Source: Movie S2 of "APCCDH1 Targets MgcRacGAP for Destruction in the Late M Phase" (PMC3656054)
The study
MgcRacGAP is a GTPase-activating protein that regulates the Rho family GTPases RhoA, Rac1 and Cdc42 and is needed for cytokinesis. The authors ask how the amount of this protein is controlled during the cell cycle, using tagged full-length and shortened versions in cultured cells.

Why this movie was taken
It follows the full-length, wild-type protein in living cells, as the reference for a companion movie of a version lacking part of its C-terminus. NIH3T3 mouse fibroblasts were retrovirally transduced with wild-type MgcRacGAP fused to mCherry. Red is the mCherry-tagged protein, so its brightness reports how much of the fusion protein is present and where; the grey image appears to be phase contrast and shows cell shape. There is no separate cell cycle marker. Single panel, Nikon Biostation, 20x objective, one image every 15 min; total duration is not stated and no clock or scale bar is visible in the frames supplied.

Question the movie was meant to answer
Does the level of tagged wild-type MgcRacGAP in a cell change as the cell goes through its cycle, and if so, when?

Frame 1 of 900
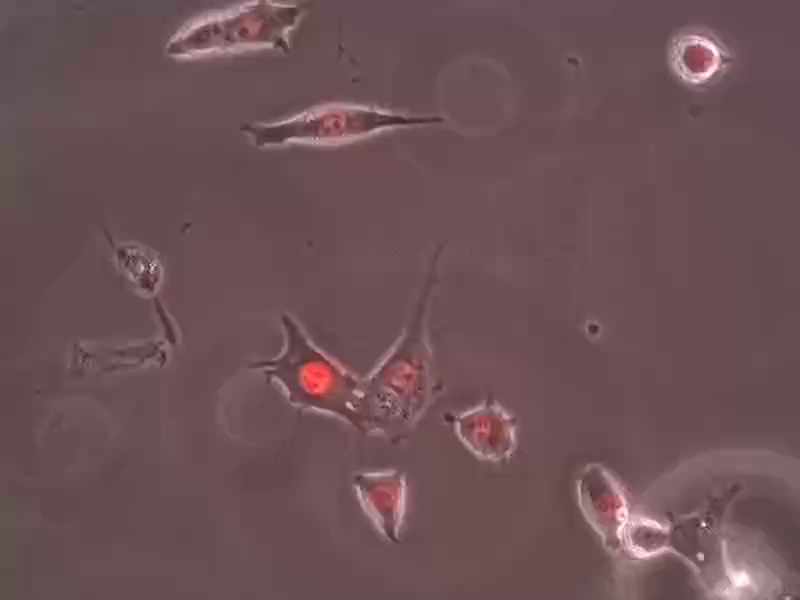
These NIH3T3 fibroblasts carry a retrovirally delivered MgcRacGAP-mCherry fusion. In dividing animal cells, MgcRacGAP pairs with the kinesin MKLP1 to form centralspindlin, which bundles midzone microtubules and helps recruit the RhoA activator Ect2, so the contractile ring forms between the separating chromosomes. In interphase, much of the protein is typically held in the nucleus. The fusion is probably driven by the viral promoter rather than the gene's own, so a rise or fall tied to division would hint at control of protein stability, although mCherry matures and fades slowly enough to blur fast changes.

At the start, the sparse cells are mostly spread or spindle-shaped, as in interphase, and most hold the fusion in the nucleus, with darker spots that are probably nucleoli. Its amount differs widely: one central cell has a far brighter nucleus than the neighbour it touches, while a few cells show almost none. That spread could reflect different cell cycle positions, or simply different viral insertions and copy numbers; only following each cell through division can separate these. One rounded, isolated cell also contains the fusion, but it may be entering mitosis or just poorly attached, since no chromosomes or furrow can be made out.

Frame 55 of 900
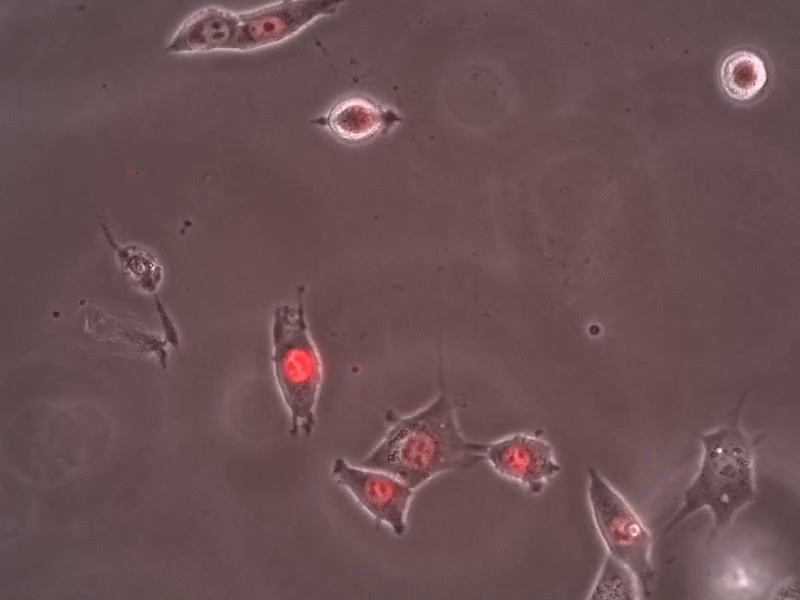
No cell divides in this interval, so the fusion's changes here belong to cells that look interphase. The two small cells beside the central one become more spread and motile, and their nuclear MgcRacGAP-mCherry rises gradually, to nearly twice its starting level, with nucleoli standing out as dark gaps. They may be recent daughters rebuilding their pool after division, but that division was not seen, and flattening could also sharpen the nuclear signal. The brightest cell keeps its high level while it pulls free of its neighbour and elongates, so changing shape and losing contact does not by itself lower the protein.

The upper spindle cell draws in its long processes and rounds up, keeping the fusion. This could be preparation for mitosis or loss of adhesion; the retraction is gradual and no furrow appears. The isolated round cell also stays round without dividing. The interval spans only about two hours (eight new images at 15 min each), longer than most mitoses but not long enough to exclude a delayed one.

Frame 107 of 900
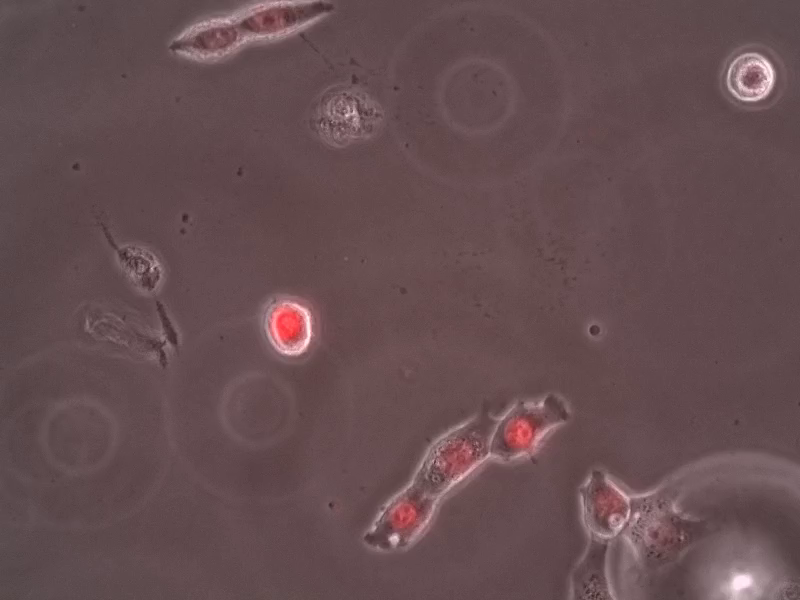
The brightest fibroblast has now pulled in its processes and rounded up, quickly and at the end of the interval, with its MgcRacGAP-mCherry still very high. This fits mitotic entry, when cortical tension rises and adhesions are dismantled, but no furrow is visible yet. Rounding alone is weak evidence: the right-hand small cell of the cluster also rounded, then spread again as one cell with its nuclear fusion intact.

The upper rounded cell did not divide. It abruptly lost its refractile edge and collapsed into a granular remnant without fusion, so it probably died and its membrane ruptured; this answers the earlier mitosis-or-detachment question. Its lost signal should not be counted as cell cycle degradation. The isolated round cell also dims without dividing, perhaps failing too.

Meanwhile, the dim member of the upper pair and the lower-right cell gain modest nuclear signal without dividing, suggesting gradual accumulation during interphase, though shape changes may contribute.

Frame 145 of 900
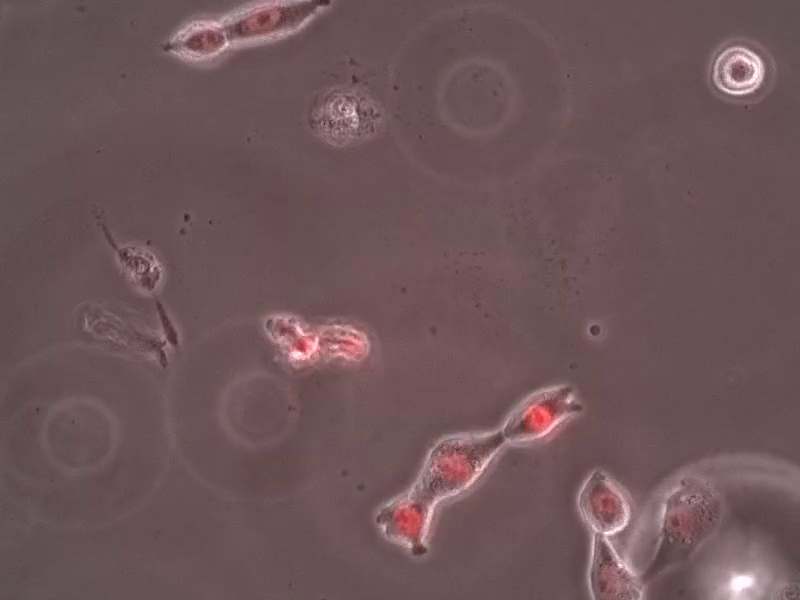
The brightest fibroblast has probably gone through mitosis and is now dividing, about an hour after it rounded up, which supports the earlier reading of its rounding. It first stays rounded with the fusion packed in the middle, then becomes almost spherical with MgcRacGAP-mCherry reaching nearer the cell edge, as expected if nuclear envelope breakdown released the nuclear pool. Its surface then blebs violently, and it ends as two unequal lobes joined by a narrower region. Each lobe holds its own patch of fusion, one of them brighter and lying toward the junction. That fits a pool being shared between two halves, perhaps into reforming nuclei; a midzone band of centralspindlin between the lobes is not resolved.

Blebbing is common in late mitosis, but cell death could also give this ragged shape, so separate daughters that respread are needed to settle it. Summed over the whole cell, the fusion is unchanged through rounding and the first blebbing, so the protein is not lost before division begins. It is about a quarter lower once the two lobes form, perhaps the start of a loss.

The chained neighbours keep their nuclear fusion as they change shape, without dividing.

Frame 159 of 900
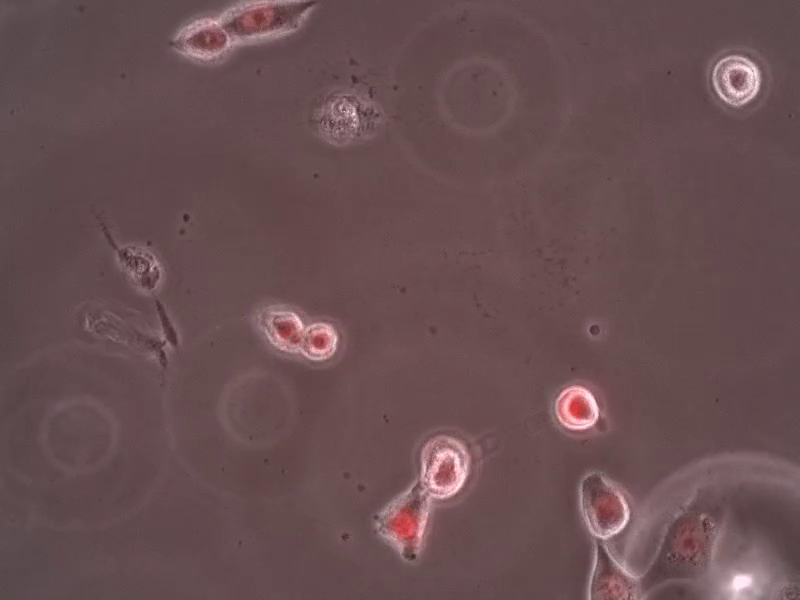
The brightest fibroblast has completed, or nearly completed, division, making cell death the less likely explanation for its ragged blebbing. Its lobes resolve into two smooth, rounded daughters that still touch, and one begins to lengthen. Each holds a compact central pool of MgcRacGAP-mCherry, probably re-imported into a reforming nucleus. A midbody may persist unseen at this magnification.

Both daughters are much dimmer than the mother, and sharing cannot explain it: added together, they now hold well under half of what she had while blebbing about 45 minutes earlier. Because they are still compact, spreading cannot explain it either, and the chained neighbours have not dimmed to match, so bleaching is unlikely. The protein is therefore probably being degraded already, during mitotic exit, before the daughters flatten.

In the chain, the two upper cells round up, leaving thin retraction fibres between them as they release their adhesions. Both may be entering mitosis, but neither has a furrow. One keeps a strong signal; the middle cell looks dimmer, although its bright phase halo makes that uncertain. The spread lowest cell stays bright.

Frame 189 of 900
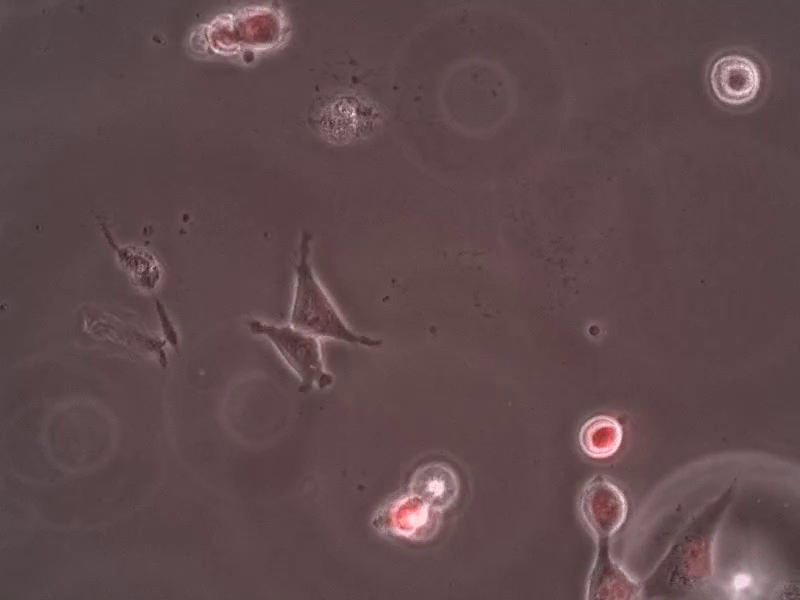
The two daughters have left mitosis and lost most of their MgcRacGAP-mCherry, the best evidence so far that the protein is removed around mitotic exit or early G1. They re-adhere quickly through many short protrusions, then lengthen into two separate spindle-like cells, which rules out death as the cause of their earlier blebbing. Their nuclei are still clearly labelled when they first flatten but fade to a faint trace as they elongate. Division had already shared out the protein, so this later drop probably reflects degradation, with further flattening contributing.

The middle chain cell probably divides too: it blebs and constricts, then resolves into two smooth, rounded lobes with little visible fusion. Their bright phase halos make that loss uncertain, and respreading must still exclude death. The lowest chain cell, touching them, draws in while keeping a strong signal, so the fall is not field-wide bleaching. The other rounded chain cell stays bright and undivided, either delayed in mitosis or merely detached. The upper pair also contracts, one cell blebbing, without a clear division.

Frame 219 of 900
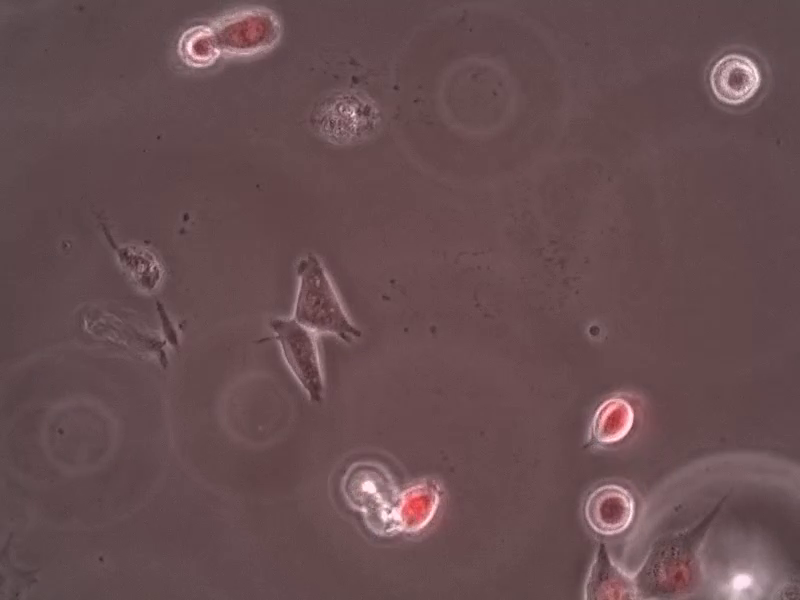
The protein stays low in the two central daughters, as expected if they remain in early G1 after clearing it. They shorten their processes and stay attached to each other, but their nuclei do not visibly refill; the slight late tint matches a rise in background.

The refractile lobes from the middle chain cell have not respread. They ride over the lowest chain cell and reach its far side, still joined and poorly adherent, unlike the first daughters, which flattened quickly. This weakens the earlier call of a division: failed cytokinesis or death is now just as plausible, so their missing fusion is poor evidence for degradation. The lowest cell emerges with its strong signal intact.

The other bright rounded cell becomes lens-shaped and sends out small processes without dividing, so detachment now seems likelier than mitotic delay. At lower right, a teardrop-shaped cell rounds up with its fusion retained, perhaps entering mitosis. In the upper pair, the blebbing cell smooths into a sphere, also retaining fusion, without a visible division.

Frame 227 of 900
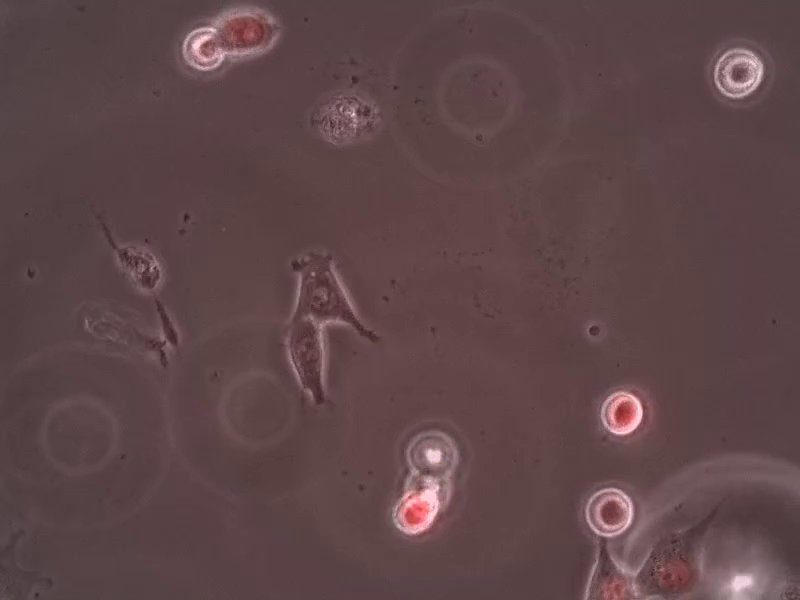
The two central daughters still hold almost no MgcRacGAP-mCherry, although they are active, healthy-looking cells. The upper one spreads a broad, ruffled edge away from its sister and trails a longer tail, a polarised migrating shape probably driven by Rac-dependent actin assembly. Its sister withdraws a side process and thickens. Their nuclei are now easier to make out in phase, yet carry no clear fusion signal. That weakens flattening as the explanation for the low signal and fits continued low protein in early G1, though there is no marker to confirm the phase.

The formerly lens-shaped cell pulls in its small processes and becomes spherical again, with its fusion still strong. This reversal fits unstable adhesion better than progress through mitosis. The lowest chain cell also becomes more compact and stays bright as it and the attached refractile lobes swing around together; those lobes still do not spread, so their fate remains unresolved. The rounded lower-right cell has not divided.

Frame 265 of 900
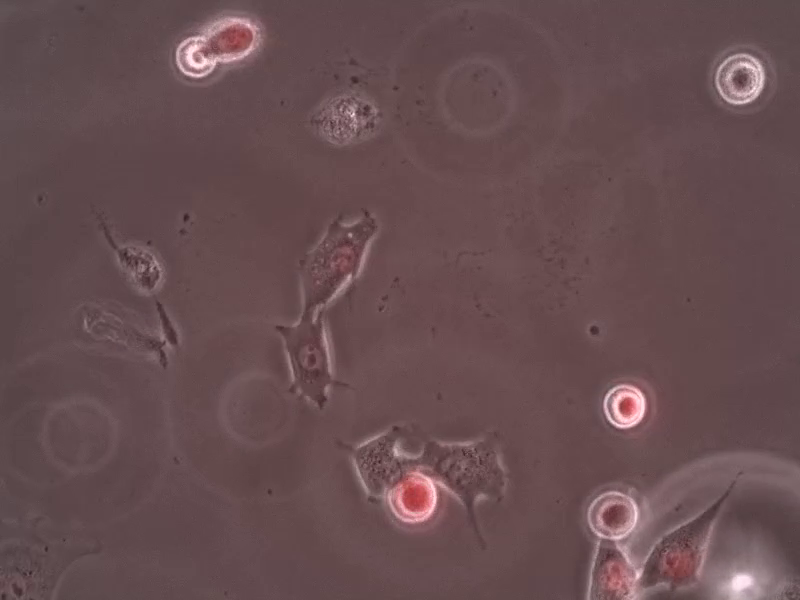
The middle chain cell did divide, most likely, and its progeny survived: the two refractile lobes finally re-adhere, one flattening just before the other, into ruffled, spread bodies on either side of the bright round cell. This corrects the recent doubt that favoured death or failure, though a thin connection between them leaves incomplete cytokinesis possible. Now flat and free of bright halos, both hold almost no MgcRacGAP-mCherry beside a neighbour that remains full of it. This second low pair strengthens the case for removal around mitotic exit, although their mother already looked dimmer.

Of the older central daughters, the upper one begins to refill, about three and a half hours after the two were born. Late in the interval its nucleus regains a modest signal while it stays spread and the background does not rise to match. Synthesis probably now outpaces degradation as it progresses through G1 or beyond. Its sister's nucleus still holds no clear signal, so the two do not restart at exactly the same time.

The lowest chain cell becomes a sphere with its fusion intact, perhaps entering mitosis, but shows no furrow.

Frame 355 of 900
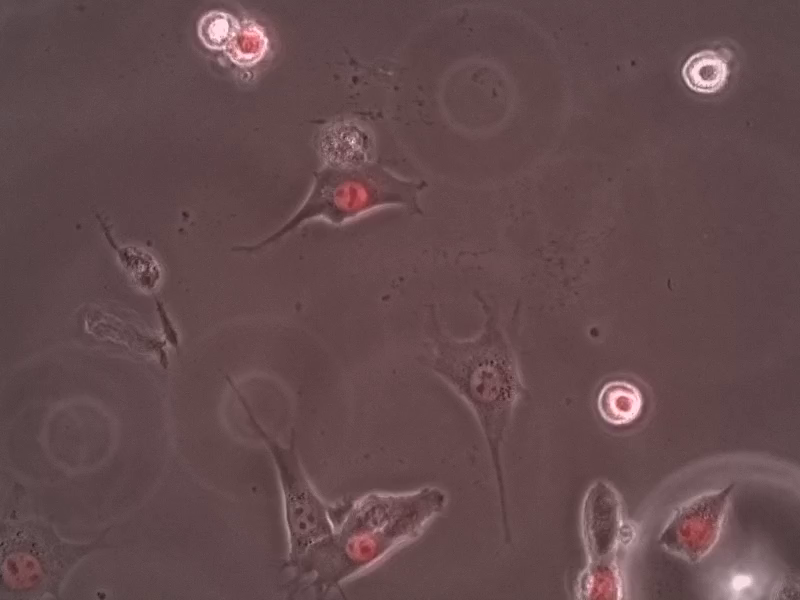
The central daughters rebuild their MgcRacGAP-mCherry pool as interphase advances. The upper nucleus brightens more than threefold while its cell stays spread, so changing shape is an unlikely cause. The lower one follows slightly later; the sisters part after stretching thin bridges between them, and the lower one migrates into the cluster, where it becomes the bright nucleus. At the lower-left edge, another flat cell gains nuclear signal without dividing, supporting gradual accumulation.

The bright chain cell blebs violently with its fusion still abundant, then becomes two refractile lobes and loses most of the signal before re-spreading. This is probably another mitotic exit with protein removal, although crowding obscures whether two daughters survive. The earlier low pair separates fully, resolving the doubt about its cytokinesis; the right daughter later shows a faint nuclear refill.

The other rounded chain cell neither divides nor ruptures, yet it keeps dimming slowly. A long-rounded cell can thus lose fusion too, but over hours, not in the hour or two seen around division.

At lower right, a dimmer round cell blebs, forms lobes and leaves an elongated, nearly fusion-free body, possibly by division. The isolated upper-right cell also blebs but does not respread, so death or failed division remains possible.

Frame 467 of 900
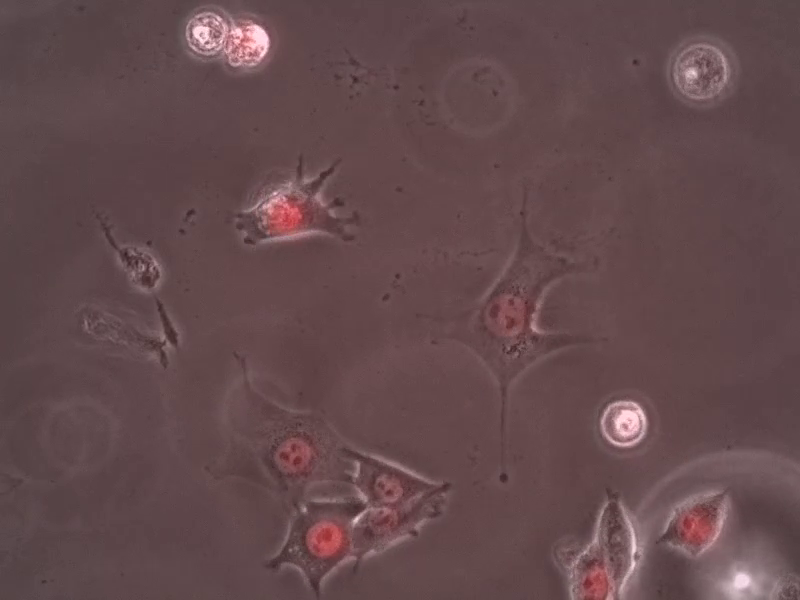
Several cells that emptied after division now rebuild their MgcRacGAP-mCherry together with healthy spreading, which makes the cycle of loss and gradual recovery more convincing. The right daughter of the middle chain cell goes from a faint nucleus to a clearly labelled one with dark nucleoli while it stays flat and migrates, so rounding cannot explain the rise. The long left cell in the cluster is its sister, which stayed behind, and it refills over the same hours although the two are far apart. Beside it, the low body left by the bright chain cell flattens to show two nuclei that brighten together, later than their neighbour's. That supports mitosis in that cell, though two daughters and one binucleate cell are hard to tell apart here.

The upper fibroblast carries the dead cell's granular remains against its body, withdraws its long tails and puts out short processes, but keeps its fusion and does not divide.

The upper-right round cell abruptly loses its halo and swells, so it probably died. The upper-left fusion-bearing cell fragments into blebs, probably dying too. Neither informs cell cycle control.

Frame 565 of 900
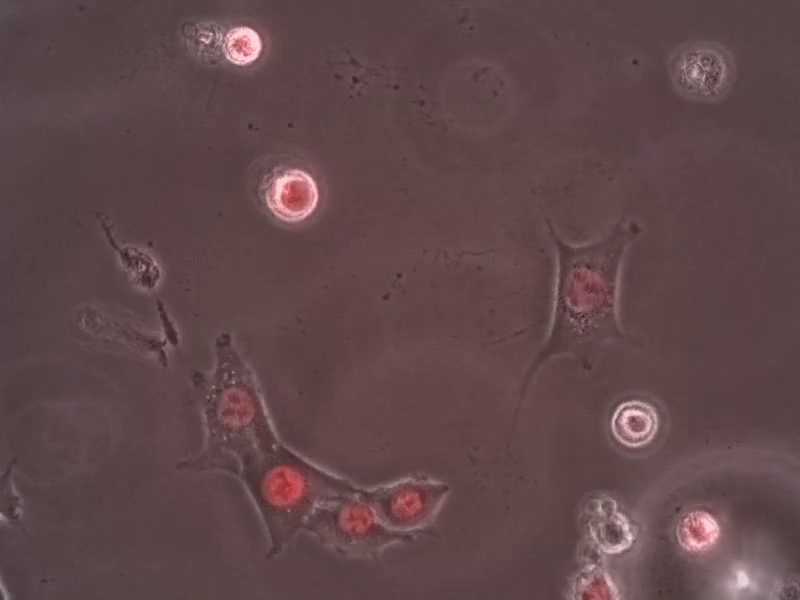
The low pair in the cluster is probably two daughters rather than one binucleate cell: their nuclei move apart, a border becomes visible between their bodies, and both regain strong MgcRacGAP-mCherry. That strengthens the pattern of loss after mitosis and rebuilding in interphase. Meanwhile the long left cell withdraws the process that linked it to this pair, turning the ring of cells into a chain. The migrating daughter keeps only modest nuclear fusion despite vigorous movement, so refilling rates probably differ between cells.

The upper fibroblast slides out from under most of the dead cell's remains, which stay stuck to its side. It becomes a spindle with a compact, bright nucleus, then rounds up abruptly. Mitotic entry is plausible, but no furrow is visible. The lower-right spindle cell, not the teardrop-shaped one described earlier, blebs and rounds with its fusion retained, without dividing; its nearly fusion-free neighbour later breaks into lobes, perhaps dying.

One correction: the upper-left fusion-bearing cell smooths back into an intact sphere, so its death is less certain; its partner instead collapses into a granular remnant.

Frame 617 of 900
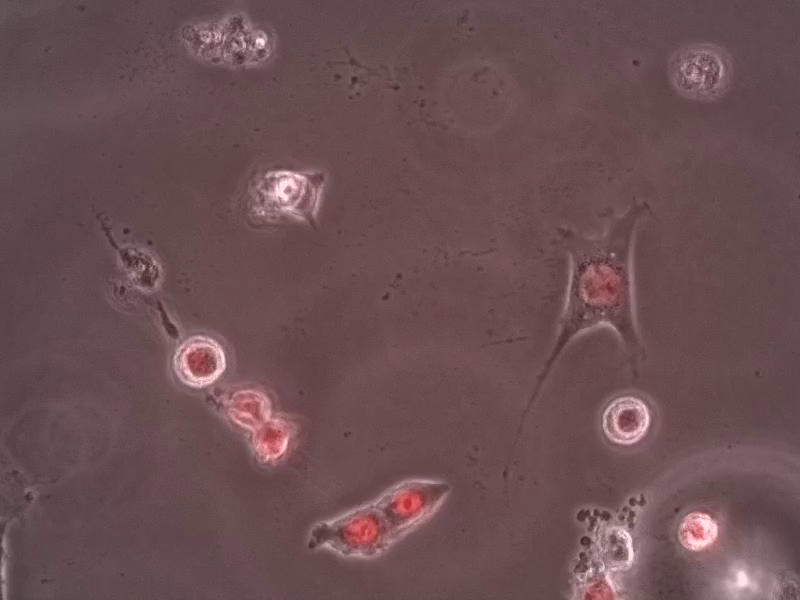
The brightest fibroblast in the chain now divides at peak MgcRacGAP-mCherry. It is the lower of the two first daughters, so it divides again about 16 hours after its own birth. Its nucleus stays sharply labelled until it abruptly draws in its processes; the fusion then fills a lens-shaped body, as expected after nuclear envelope breakdown, and the body narrows into two lobes that both still carry strong signal. Summed over the cell, the fusion has not fallen, so accumulation runs right up to mitosis and any loss must come later. Its left neighbour rounds up almost simultaneously, fusion intact but without a furrow. The cluster's low pair, left isolated, stays in interphase with well-filled nuclei.

The upper fibroblast, sister of the dividing cell, blebs into several lobes with its fusion present, then loses most of it over about an hour while putting out pointed processes. This fits mitotic exit with degradation. The granular material beside it is the old corpse it was already carrying, not a dead daughter. Only one active body is clear, so its cytokinesis may have failed.

The upper-left sphere finally collapses into a granular, fusion-free remnant, so it did die; that sudden loss reflects rupture, not cell cycle control.

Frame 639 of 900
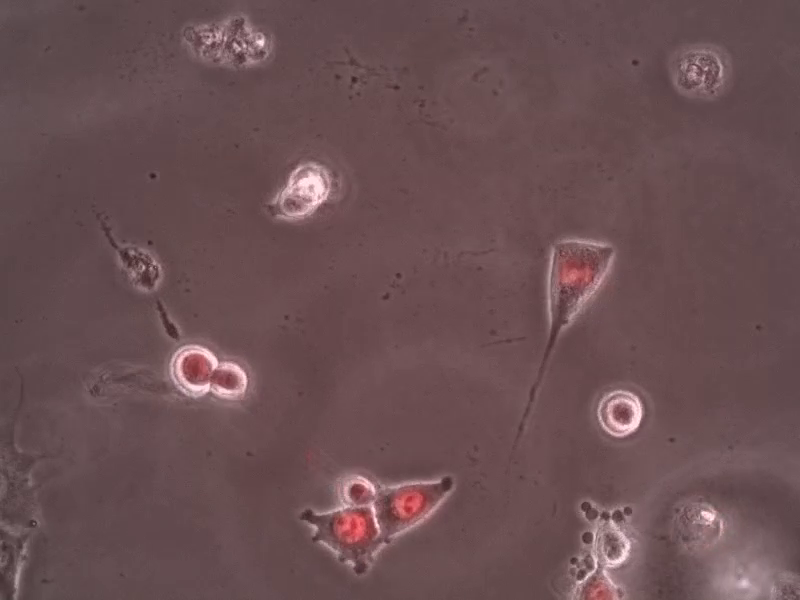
The chain fibroblast completes division, and its two daughters crawl apart in opposite directions. They bleb as they separate, then stay joined by a long, thin bridge with a central knot, probably the midbody, before the bridge breaks or retracts. A faint patch of MgcRacGAP-mCherry along the bridge, with a trace left after it disappears, fits the protein's known place at the midbody, though the signal is barely above background. One daughter settles against the left round cell, so that apparent doublet is two neighbours rather than a furrow; the other docks on the cluster pair.

Both daughters are round and still hold compact fusion pools, dimmer than their mother's, while the interphase pair stays bright. Loss is therefore incomplete just after division, as in the first daughters.

The right-hand migrating fibroblast narrows around a long tail, keeping its nuclear fusion. The upper cell draws in its processes without respreading, leaving its division uncertain. The bright lower-right sphere abruptly becomes a pale, fusion-free ghost, probably by rupture at death.

